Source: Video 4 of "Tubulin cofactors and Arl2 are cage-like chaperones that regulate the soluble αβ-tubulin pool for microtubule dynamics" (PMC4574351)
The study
The authors study how tubulin cofactors and the small GTPase Arl2 handle soluble αβ-tubulin, using purified proteins and structures. They also test in living budding yeast (Saccharomyces cerevisiae) what a GTP-locked Arl2 mutant (cin4-Q73L) does to microtubules.

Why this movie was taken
It is the wild-type reference (strain yJM0562, no mutant Arl2) for companion movies of cells expressing cin4-Q73L. Cells express Tub1-GFP (α-tubulin), so bright signal in this single greyscale channel reports microtubules, with unassembled tubulin as diffuse signal. Cells came from an asynchronous, early log-phase culture and were mounted on agarose. One field, spinning disk confocal; each frame is a composite of 13 planes 400 nm apart, taken every 4 s for 10 min (printed clock 0 to 600 sec). Playback is 60 times real time. No scale bar is given. In such movies the authors measured astral microtubule length, from the spindle to the microtubule's far end, in preanaphase cells.

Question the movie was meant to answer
How do microtubules in unperturbed wild-type cells change in length and arrangement over 10 min?

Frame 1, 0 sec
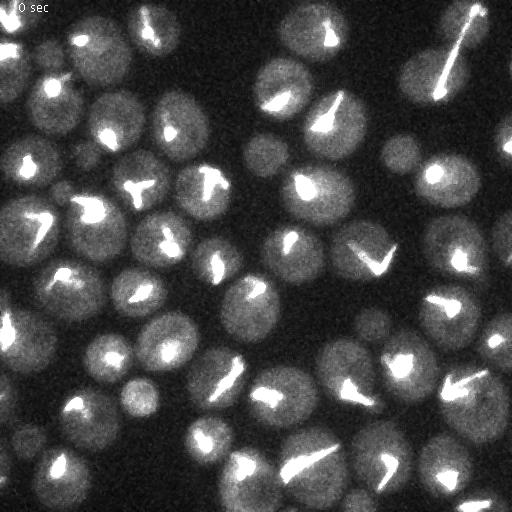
These wild-type yeast cells are holding most of their visible polymer in a few microtubules organised by spindle pole bodies, while soluble αβ-tubulin fills the cytoplasm as the diffuse Tub1-GFP haze. In budding yeast the nuclear envelope stays closed. Each pole body, embedded in it, nucleates nuclear microtubules that form the spindle and a few astral microtubules that enter the cytoplasm. Astral plus ends grow and shrink by dynamic instability, and through cortical contacts, dynein and Kar9-guided transport they position the nucleus and spindle at the bud neck. Tubulin cofactors and Arl2 (Cin4) help make and maintain the dimers that feed this growth. This movie sets the normal range of behaviour against which GTP-locked Cin4 will be judged.

As expected of an asynchronous culture, the cells are at different stages. Most have one compact bright focus or short bar, probably a pole body with its nuclear microtubules or a short preanaphase spindle, and many extend one or two thinner astral arms toward the cortex, some bent into a V. In one large-budded pair, a long thin spindle already spans the neck, so that cell is in anaphase. Several small, dim round bodies, probably buds, contain soluble tubulin but no evident microtubule. One frame cannot tell which ends are growing.

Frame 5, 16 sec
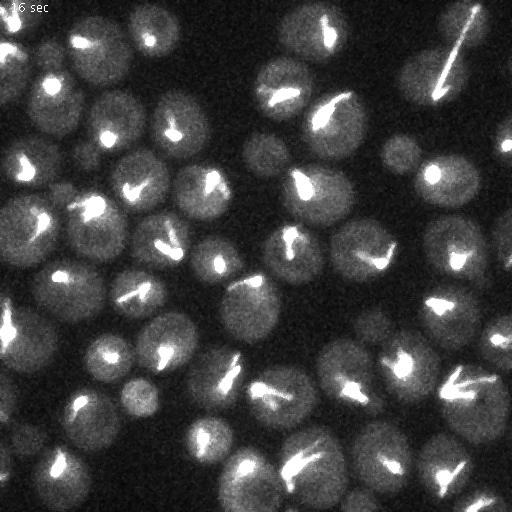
Individual astral microtubules are switching independently between growth and shortening, as expected of dynamic instability, while the pole bodies and spindles that anchor them stay largely in place. In one cell near the top of the field, the arm extending from the bright focus is lost within about 8-12 s. The Y-shaped array in another cell loses one arm, and the longer, fainter arm of the wide V draws back toward its vertex. Meanwhile, other cells extend arms: one focus sends a thin process along the cortex, mostly after 8 s. Opposite behaviour in neighbours, and in arms of one cell, argues for stochastic switching at each plus end, probably through loss or regain of a GTP-tubulin cap, rather than a shared change in tubulin supply.

Some arms also swing, probably through cortical contacts or motors, and tilting in depth could mimic some length changes. The anaphase spindle barely changes length, but a short, probably astral, side arm becomes visible at its mother-side pole.

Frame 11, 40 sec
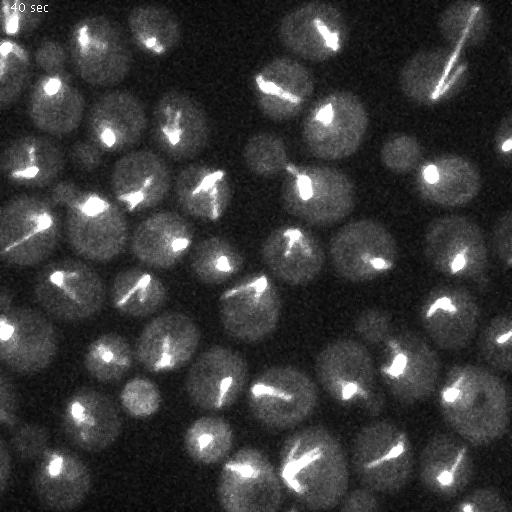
Astral microtubules keep switching independently, and several have now gone from long arm to stub within this interval. The V-shaped array loses both arms by about 28 sec. In the large cell with several spread arms, these survive until then but collapse to a compact focus by 40 sec. Meanwhile, a cell at the edge of the field steadily extends one arm from its focus toward the opposite cortex. At the mother-side pole of the anaphase spindle, the side arm lengthens toward the mother cortex, supporting its astral identity, while the spindle itself barely changes.

Growth takes tens of seconds, whereas some losses take only a few frames, fitting slow GTP-tubulin addition and faster depolymerisation after cap loss. One long arm loses about half its length between 36 and 40 sec, abruptly enough that tilting may contribute. Other bars swing, notably one that turns and spans its cell, perhaps through cortical pulling or pushing. The cytoplasmic haze dims by roughly a tenth between 16 and 40 sec across the field, as photobleaching would do, so it cannot report the soluble tubulin pool. It is the lack of shared timing between arrays that argues against a common change in supply.

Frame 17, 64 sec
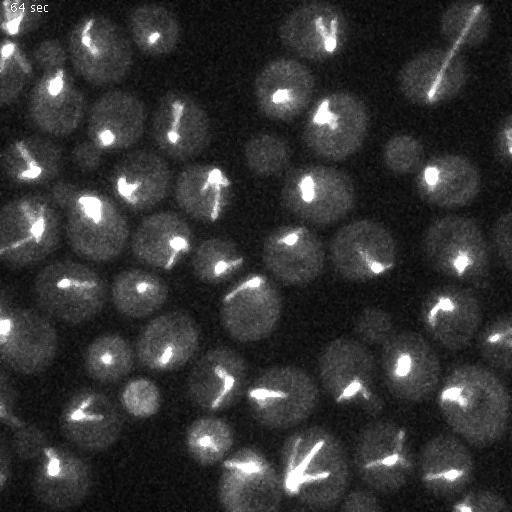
Astral microtubules continue to turn over one by one, and single cells now show growth and loss from the same pole body. In one V-shaped array, the arm crossing the cytoplasm fades away by 64 sec while its partner lengthens. A neighbouring cell holds its long arm until 52 sec, then loses it over about 8-12 s, probably by catastrophe after its GTP cap fails. Next to it, a focus that was compact until 52 sec extends an arm to the cortex in about three frames, so regrowth can also be quick.

The bar spanning one cell collapses to a compact focus by about 52 sec, suggesting that much of its length was astral rather than spindle. An arm pointing toward a small bud disappears by 48 sec, and the bud takes in no spindle. The anaphase spindle keeps nearly its full length while its mother-side astral arm is lost, so its overlapping nuclear microtubules are probably more stable.

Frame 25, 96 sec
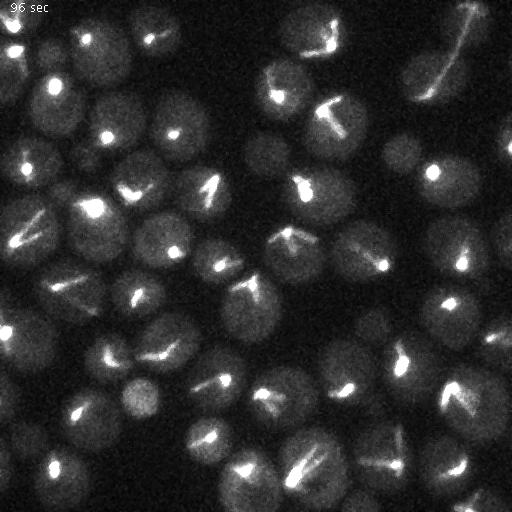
Astral microtubules keep turning over individually, and one is now probably moving its nucleus. In a cell at the edge of the field, the pole body is already under way at 64 sec and travels about half the cell's width by 76 sec, toward the cortex its arm had reached. That arm shortens as the pole body advances, with its far end still at the cortex; the pole body then stays put with two arms trailing into the cytoplasm. Cortical dynein, or a shrinking end held at the cortex, would explain this; pushing from the other side is less likely but not excluded.

Elsewhere, one long arm fades between about 76 and 92 sec, and another swings sideways before vanishing by 84-92 sec. A nearly bare pole body spreads three arms by 92 sec, while another loses its arm by 80 sec and has new ones by 96 sec, indicating renewed nucleation or rescue.

The anaphase spindle bows as side arms appear at both poles, so sideways astral forces may be bending its slender midzone. It remains continuous, with no sign of disassembly.

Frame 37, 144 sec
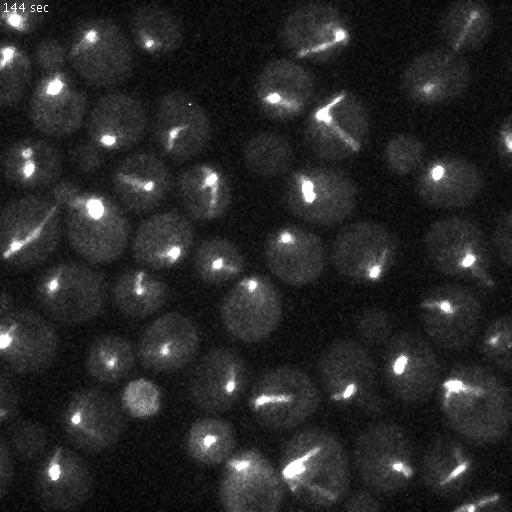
The large-budded cell is now dismantling its anaphase spindle, probably as it exits mitosis. Its interpolar microtubules still link the two poles, thin and bowed, at 132 sec. By 136 sec they have broken inside the mother, about a third of the way from the mother pole. The short mother piece is gone by 140 sec, leaving a polar focus, while the longer bud piece still reaches from its pole to the neck at 144 sec. This fits the midzone overlap failing and the freed plus ends depolymerising toward the poles; the mother half disappears first at least partly because less of it was left. In budding yeast, Aurora B, kinesin-8 and APC-Cdh1 drive this step, but none is visible here. The spindle's earlier stability was therefore stage-dependent.

Elsewhere astral turnover stays unsynchronised. Two neighbouring cells with spread arms lose them one after another, leaving near-bare foci by 144 sec, and another cell loses both long arms by about 112 sec. Meanwhile, a long arm grows to the opposite cortex in one cell, and in another a thin arm extends past the apparent cell edge, perhaps into a small bud.

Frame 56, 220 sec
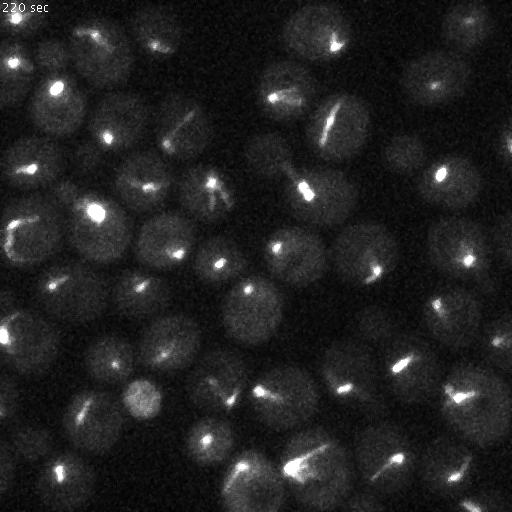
The preanaphase spindle in one budded cell is now being aligned with its bud. From about 156 sec, its bud-facing pole extends an astral microtubule through the neck. The microtubule enters the bud by 184 sec, is clearest at 208 sec, then fades partly. Meanwhile the short, bright spindle tilts toward the neck yet stays in the mother and keeps its length. Elsewhere in budding yeast, Kar9 links such plus ends to Myo2 motors on bud actin cables, probably the source of this pull; dynein is an alternative.

The anaphase cell finishes dismantling its spindle: the bud half, long at 144 sec, is largely gone by 156 sec, leaving dim separate poles. The mother pole briefly puts out arms, so loss is specific to the spindle, not to all polymer.

Astral turnover continues: one cell fans out several arms over roughly 50 sec, then loses them within 12 sec. In the cell at the field's edge, a straight array becomes bent along the cortex, perhaps by buckling or cortical sliding.

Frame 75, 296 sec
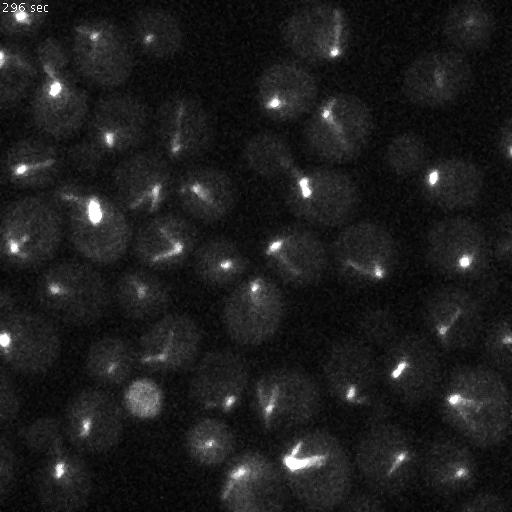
Budded cells keep sending astral microtubules toward their buds. Near the top, one cell's compact spindle extends an arm into the bud by 272 sec and keeps it to 296 sec. In the largest bright-spindle cell, an arm reaches the bud and bends inside it as the spindle turns. The earlier cell loses its bud arm by about 228-236 sec, and its spindle swings back roughly 30 degrees before a faint arm returns by 296 sec, so alignment is not yet held. All three spindles remain short and in the mother, so probably they are being oriented before anaphase, perhaps by Kar9-Myo2 or dynein.

In the edge cell, the bent cortical array straightens by 232 sec, then shortens. Between 276 and 296 sec its pole body slides over a third of the cell's width along the cortex, toward where another arm had reached. A second cell's pole body moves down its own shortening arm from about 270 sec and trails a new arm by 296 sec. Both fit cortical pulling on the nucleus.

Elsewhere, one pole body grows a stub into a long arm over about 50 sec, whereas the brightest array shortens its long arm in steps from 228 sec, is a compact mass by 268 sec, then spreads two arms by 296 sec. That recovery suggests renucleation or rescue from an ample dimer pool.

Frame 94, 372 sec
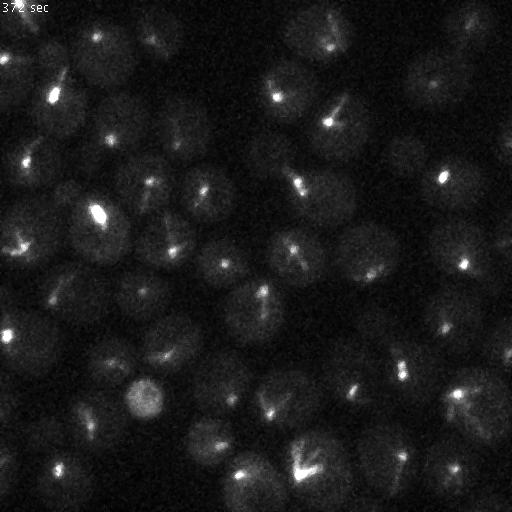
Budded wild-type cells keep renewing the astral microtubules that orient their preanaphase spindles, so a bud contact seems to last only tens of seconds. Near the top, one cell loses its bud-directed arm by 308-320 sec and regains one by 372 sec. The largest bright-spindle cell holds its bud arm to about 348-356 sec. From about 320 sec its other pole grows an arm deep into the mother, longest near 356-360 sec, and both are gone by 372 sec. Another short spindle rotates over about 50 sec as a faint arm extends from the pole it turns toward, consistent with cortical pulling. The first cell seen probing its bud still rocks its spindle by some 20 degrees; one pole faces the neck by 372 sec, but the axis is not yet in line with it. None has visibly elongated into anaphase.

In another cell, the pole body crosses over a third of the cell's width between 324 and 348 sec, straight along its long arm, which shortens ahead of it while still reaching the far cortex. It then regrows two arms. This direction fits pulling by cortical dynein or by a captured shrinking end, which in budding yeast can both move the spindle (PMC6080947).

Elsewhere, one arm lengthens until about 320-336 sec and is gone by 360 sec. The brightest V persists and opens before shortening and blurring, suggesting bundled microtubules.

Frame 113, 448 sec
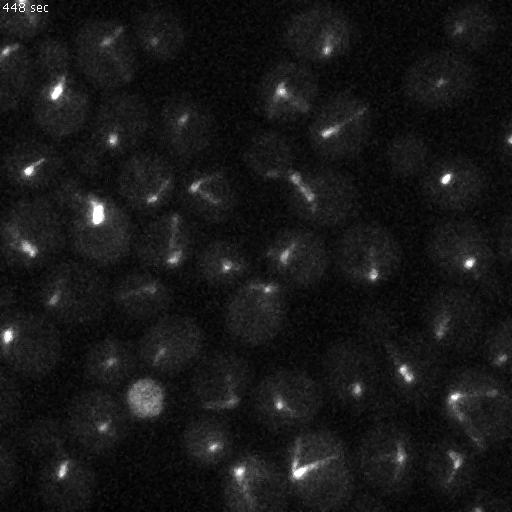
One centrally placed budded cell may now be entering anaphase. Its bud arm shortens away by 408 sec and its spindle stays short until about 412 sec. It then lengthens steadily, the distance between its poles growing by a half or more by 448 sec, while the axis swings into line with the neck and the bud-facing pole sits close to it. A new arm reaches and curves inside the bud by 436-448 sec and a fainter one leaves the opposite pole, so cortical pulling could assist midzone sliding. A tilted spindle levelling out would also look longer, so anaphase is only probable. Other budded cells keep short spindles; one sends a long arm toward its bud and the largest regains one.

Unbudded-looking cells keep turning over arms independently. One grows an arm across its cytoplasm over about 50 sec, then loses nearly all of it between 436 and 448 sec, as after catastrophe. In another, the pole body travels along its arm from 408 to about 440 sec, covering roughly half the cell's width. The arm shortens throughout while its far end stays near the cortex, suggesting that the nucleus is being reeled in by cortical pulling.

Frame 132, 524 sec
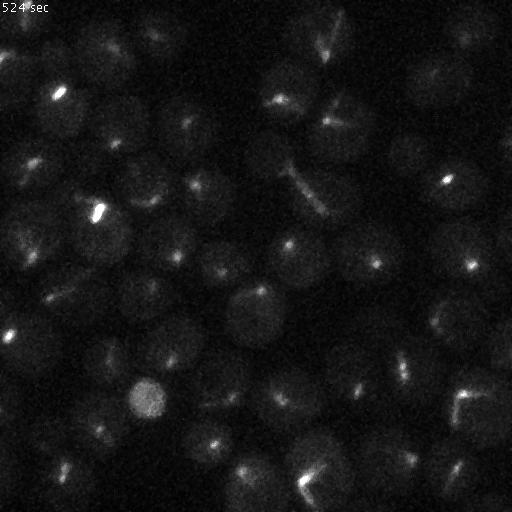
The central budded cell is now more convincingly in anaphase. From about 488 to 524 sec its spindle is a thin, nearly continuous rod that reaches about twice its 448 sec length, with one end deep in the mother and the other at or just through the neck. Sustained lengthening and thinning fit midzone sliding better than a spindle merely levelling out. Near 472 sec, fainter astral microtubules extend beyond both brighter poles, so its full extent then overstates the spindle itself.

Other budded cells keep short spindles. Near the top, one grows an astral arm well into its bud by 480 sec, holds it to 496 sec, then loses nearly all of it within a single 4 sec interval, without any lasting change in its spindle. In another, the bud-directed arm, long at 460 sec, shortens to a faint stub by 488-500 sec.

Astral turnover elsewhere remains asynchronous. The edge cell's V collapses by about 476 sec, then rebuilds two arms by about 512 sec, while near the top another pole body grows an arm to the cortex over roughly 50 sec. The brightest V loses one arm after 500 sec as another points in a new direction, suggesting renucleation or swinging. Repeated recovery argues that wild-type cells retain enough polymerisable dimer.

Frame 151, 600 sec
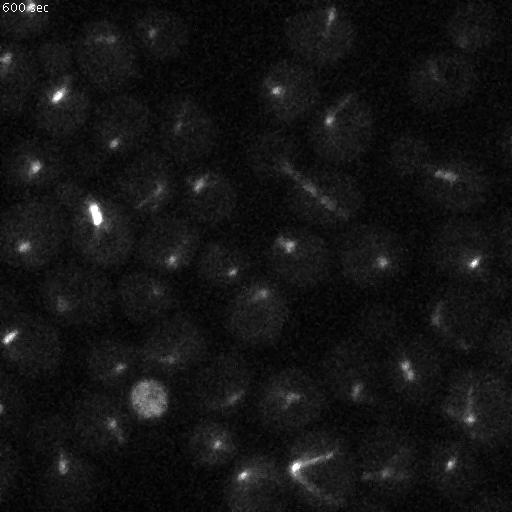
The central budded cell continues probable anaphase: its spindle becomes longer and fainter by 600 sec, still spanning the neck, while a thin, probably astral, extension bends inside the bud around 548 and 576 sec. Another budded cell may be following. Its compact spindle turns, dims and stretches from about 556 sec, nearly doubling in length by 600 sec while a faint arm points toward its bud. Levelling out could look the same, so its stage is uncertain. The largest bright spindle loses its bud arm between 560 and 576 sec but stays short, swinging slightly toward the neck.

Near the top, one pole body travels roughly half the cell's width along its long arm between 560 and 588 sec as that arm shortens, then trails a new arm inward by 600 sec. At the field's edge, a second pole body leaves its corner between 576 and 592 sec and moves over a third of the cell's width in the direction of a long, faint arm. Both look like the earlier jumps and suggest cortical pulling, probably by dynein or a captured shrinking end. Elsewhere, one cell grows an arm by 548 sec and loses it by 600 sec, whereas the brightest V persists. Wild-type turnover thus remains asynchronous and renewable throughout.

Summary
These wild-type yeast anchor their Tub1-GFP polymer at spindle pole bodies. Nuclear microtubules form spindles, while dynamic astral microtubules probe the cytoplasm, cortex and bud. Throughout 0-600 sec, astral arms grew over tens of seconds and often vanished within about 8-12 sec. Neighbouring cells, and arms of one cell, were out of step, and across 24 cells the arrays showed no more common timing than chance, as expected if each plus end gains or loses its GTP cap by chance.

Spindles were steadier and changed with cell-cycle stage. One anaphase spindle spanned the neck from 0 to 132 sec, broke inside the mother by 136 sec, and left separate polar foci by about 156 sec. A second cell held an astral microtubule in its bud from about 184 sec to 220 sec, yet its short spindle rocked by 20-30 degrees as bud arms came and went. It came into line with the neck only as it elongated, probably in anaphase, from about 412 sec to 600 sec. Another spindle may have begun elongating near 556 sec. Kar9-Myo2 and dynein probably provide the orienting forces, but the movie does not show them.

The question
Unperturbed cells repeatedly lengthen, lose and rebuild a few astral microtubules per pole body, while preanaphase spindles stay short and mostly reorient. The movie answers this clearly in kind but only partly in numbers. Comparing 0, 64, 220 and 372 sec shows arrays in the same cells changing among stubs, single arms, Vs and fans; 220, 372 and 600 sec show spindle orientation and then elongation. Rates, catastrophe frequencies and true lengths need traces of every frame and a scale. The cytoplasmic haze falls to about a fifth by 600 sec, almost certainly by photobleaching, since one round body without microtubules, probably dead and autofluorescent, hardly dims after 40 sec. Faint ends are therefore hidden late on, and sparser arrays at 600 sec do not demonstrate less polymer. The effect of GTP-locked Cin4 requires the companion movies.

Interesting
1. Some pole bodies jump a third to nearly two thirds of a cell's width (about 60-76, 276-296, 324-348, 408-440, 560-588 and 576-592 sec), in the clearest cases along an arm that shortens ahead of them while its far end stays at the cortex. Cortical dynein or a captured shrinking end could be pulling the nucleus. The movement is convincing, the mechanism moderately so. Test with nuclear and cortical markers in *dyn1Δ*, *num1Δ*, *kip3Δ* and *kar9Δ* cells.

2. The first anaphase spindle breaks about a third of the way from its mother pole, and the short mother piece is gone by 140 sec, before the long bud piece (about 156 sec). The off-centre break may be enough to explain this order, though unequal depolymerase activity could add to it. With one clear case, confidence is low. Test by imaging many spindles with Ase1 and Kip3 markers and in *kip3Δ* cells.

3. Several arms from one pole body sometimes collapse almost together, as in the large cell near 28-40 sec and a fanned array before 220 sec. This could mean bundling or shared regulation within a cell, or simply chance. Confidence is low. Test by comparing catastrophe timing within and between cells against random shuffles, using calibrated microtubule number and a plus-end marker such as Bim1.

